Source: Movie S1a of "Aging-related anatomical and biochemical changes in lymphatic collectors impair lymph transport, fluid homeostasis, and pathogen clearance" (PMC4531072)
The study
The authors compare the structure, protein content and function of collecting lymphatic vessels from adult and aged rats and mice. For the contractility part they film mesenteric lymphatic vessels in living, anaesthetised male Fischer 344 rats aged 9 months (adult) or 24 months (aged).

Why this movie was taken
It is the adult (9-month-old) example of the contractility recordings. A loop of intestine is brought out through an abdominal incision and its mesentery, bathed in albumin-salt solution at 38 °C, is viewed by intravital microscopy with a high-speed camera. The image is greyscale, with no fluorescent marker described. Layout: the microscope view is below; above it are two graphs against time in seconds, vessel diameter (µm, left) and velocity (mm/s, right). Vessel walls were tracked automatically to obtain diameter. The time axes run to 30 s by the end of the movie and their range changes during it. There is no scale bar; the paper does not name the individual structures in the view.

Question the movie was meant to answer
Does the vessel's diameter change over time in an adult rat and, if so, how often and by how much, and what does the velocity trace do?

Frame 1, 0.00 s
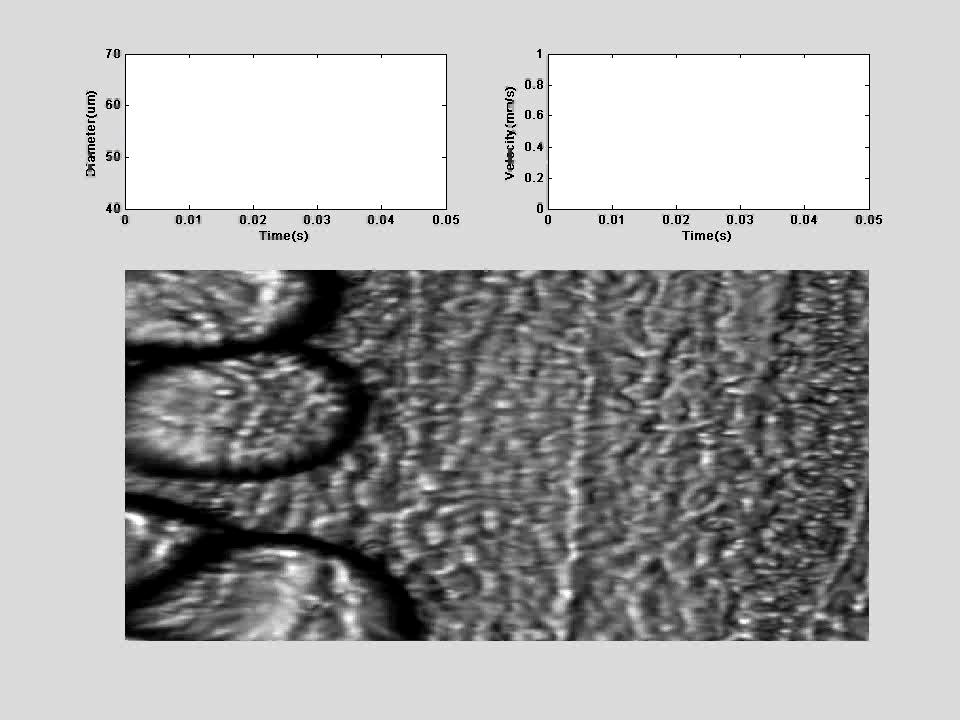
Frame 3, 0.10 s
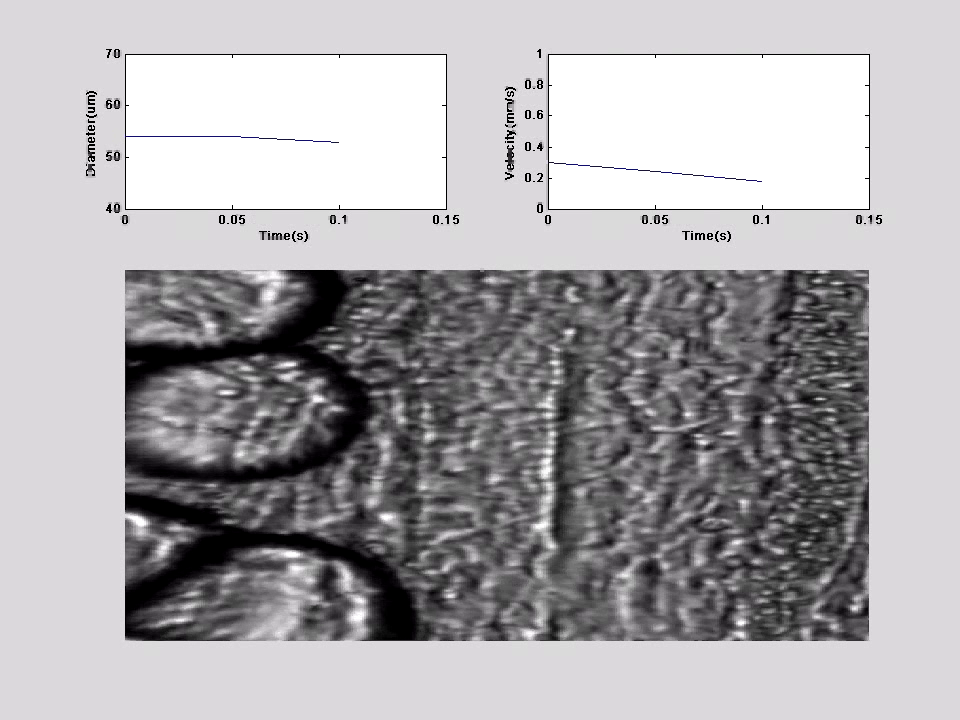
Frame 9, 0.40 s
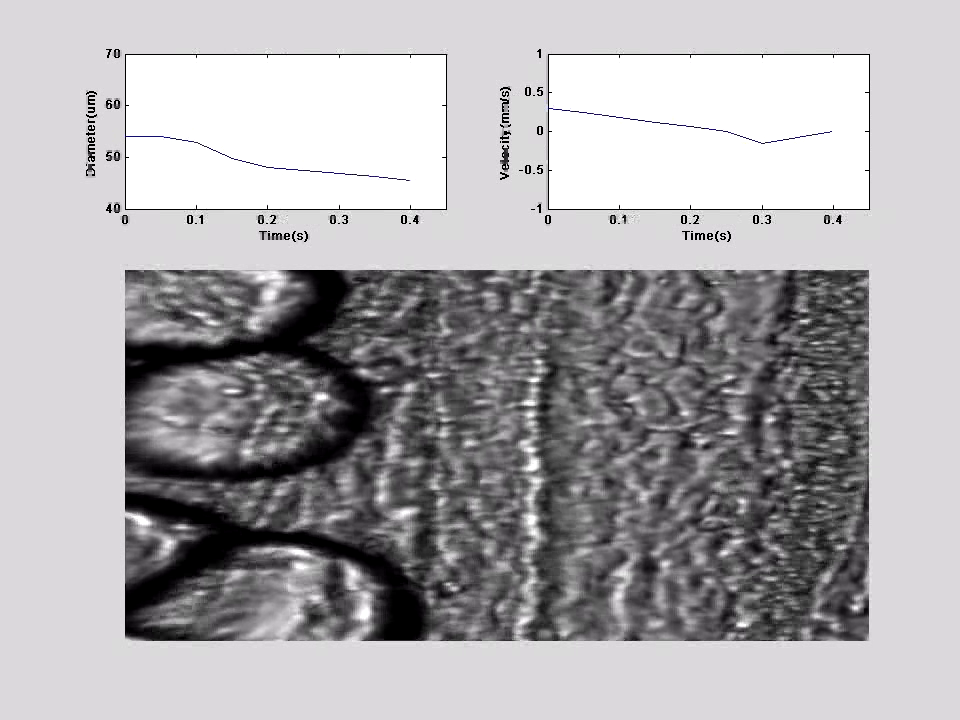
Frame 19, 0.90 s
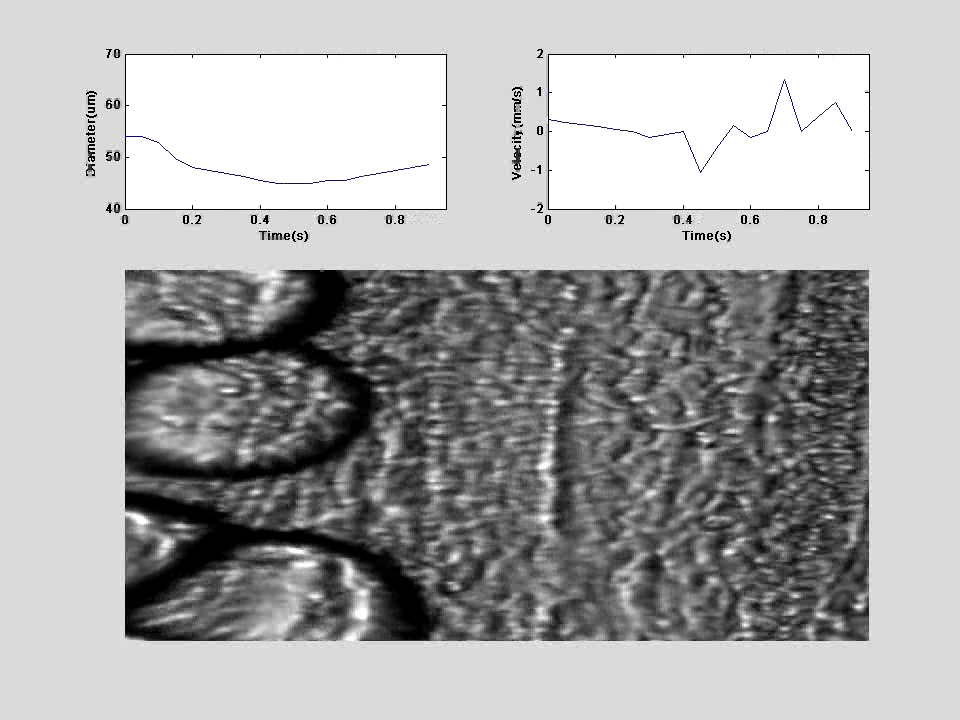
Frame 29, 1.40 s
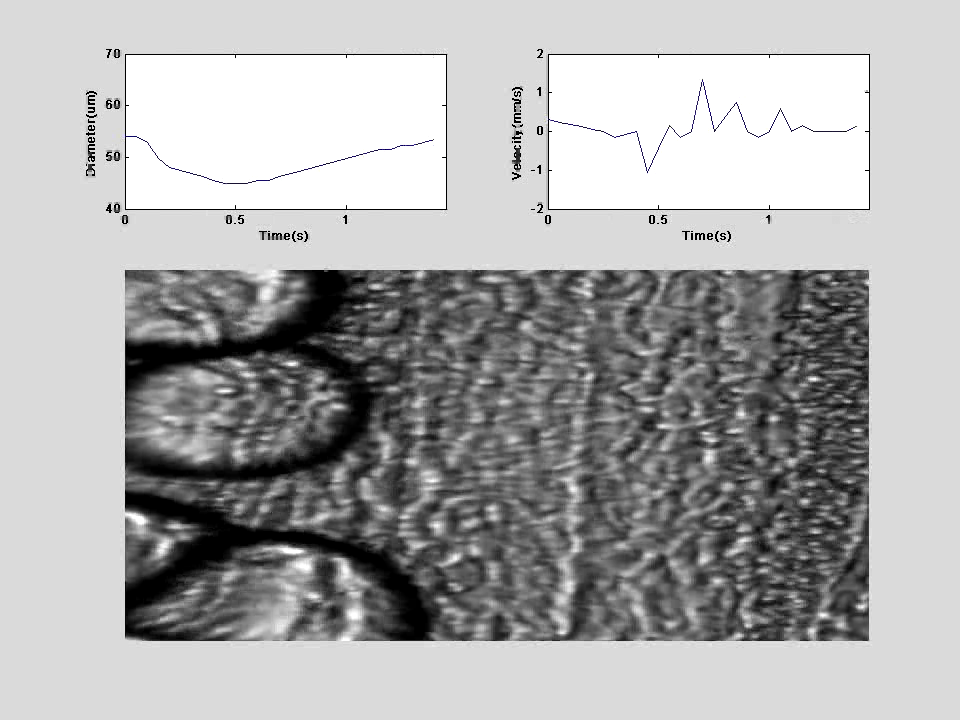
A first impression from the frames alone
Visible walls close by about half while the tracked diameter falls by only a fifth. Seen: in each of the four beats the gap between the wall lines nearly halves, while the trace falls about 20-23%, with an early lag. If the lines mark the lumen, cross-section would fall by roughly 70-75% for a round vessel rather than 35-41%, so ejection would be strongly underestimated. Inference: the tracker may follow outer edges while the wall thickens inward, average a longer stretch, or smooth the signal; or the bright lines may be optical features that do not mark the inner face.

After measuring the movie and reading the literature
Plotted diameter understates visible lymph vessel narrowing
In one movie of a pumping rat lymph vessel, two visible edges come together by almost half at each of four beats while the diameter plotted above them falls by only a fifth, probably because the automatic tracker did not follow both of these edges.

A collecting lymphatic pumps by narrowing, and the paper turns a tracked diameter into amplitude, ejection fraction and pump flow. This movie lets the tracked number be compared with the picture.

First, what could not be tested. The authors' tracking points and the calibrated raw video are not available, so the cause is inferred, and whether the visible lines are the inner or outer face of the wall is unknown.

What is seen: in 4 of 4 beats of one vessel, two lines approach each other. Their gap falls 46-48% while the plotted diameter falls 19-23%. Other fringes give 43-45% or 51-53%. Evidence along the vessel is weaker than it first looked. Eight bands gave 34-54%, but with windows chosen separately for rest and peak. With identical windows only one band gives a clean pair in all three beats, 48-50%; in others the left edge is lost in texture. The right edge is robust, 15 of 15 cases, and alone moves 46-63 px, more than the whole plotted fall relative to a 200 px gap. If the section is round, area falls 71-73% by the lines and 35-41% by the trace. The suggested early lag is not general; overall the trace is aligned or slightly early.

Why? Smoothing enough to shrink the fall would roughly double beat length. An outer edge 35-50 px outside each line could give the right size, but tissue there moves only partly as predicted, no clear edge is seen, and the beat would be too long. Incomplete tracking fits better: the trace falls about 2.3 um before beat 3 with the gap almost unchanged, and rests 1.7 um higher after beat 4 with the gap slightly smaller. Each occurs at one beat of three, and the other baselines agree with the edges. Following only the left wall reproduces the size (20, 20, 20% against 21, 20, 19%) but recovers too late in all three beats, so that version is not established.

The aged movie does not settle it: its trace falls 37-38%, between two visible pairs at 26-27% and 48-50%.

The source passages and Fig. 2 do not compare edges with trace; Fig. 2b shows a different adult diameter tracing, with five beats. The nearest opened paper already warns about single-point edge detection in fatty mesentery and overlays edges for checking. What remains is a probable measurement fault in one illustrative recording. It says nothing about the group data.

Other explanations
(1) Tracker followed an outer wall or perivascular edge while inner edges close (about 20%). For: incompressible model gives 20-23% for features 269-285 px apart, about 35-50 px outside each line; tissue there moves inward with decreasing steps. Against: measured steps fit only partly (x=645: 14-23 px, predicted 25; x=625: 24-28, predicted 29; x=365: 18-20, predicted 34); no clear continuous edge seen there; predicted half-width 1.01-1.11 s against 0.81-0.92 s. (2) Lines are optical features that do not mark the inner face (about 15% as full explanation). For: bright-dark offset stays 16-17 px at rest and peak, like a fringe on one surface. Against: neighbouring tissue moves inward with them. Inner versus outer face is undetermined. (3) Temporal smoothing as sole cause: unlikely (<3%); a boxcar of about 2 s gives 19-27% but widens the beat to 1.7-2.1 s. (4) Averaging over displayed length: unlikely (<5%) since the right edge moves 46-63 px in five bands, but not excluded, because the left edge could not be measured without assumptions in most bands. (5) Trace taken from a segment outside the crop: not excluded (about 5%).

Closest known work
Nearest opened: PMC9787391 (Vmeasur; passages). Same: warns that single-point edge detection is inadequate for vessels in mesenteric fat because visibility fluctuates, overlays detected edges for checking, and lists Akl 2011 as tracking after manual wall selection. Differs: does not test this tracker or recording. All that is left as new is this one recording's mismatch. PMC8357335 (passages opened): wall detection as an added problem in isolated contracting lymphatics, for flow measurement. PMC5454878 (passages opened): review by the same group; no tracking validation in passages read. PMC3953588 and PMC12645537: abstracts only, diameter-tracking tools. Dixon 2006, Akl 2011, Davis 2011 not found by the searches, so unread.

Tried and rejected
Free left-line track in rows 385-465 jumped to a wrong feature and gave 25-28% (discarded). Same-window edge picking failed for the left edge in most bands. Last-point trace reading was biased. Patch matching inside moving walls lost correlation. Temporal-variance map did not separate lumen from tissue. Absolute scale from about 0.6 um trace steps not used, since one step need not be one camera pixel. My first statement that length-averaging was excluded is withdrawn.

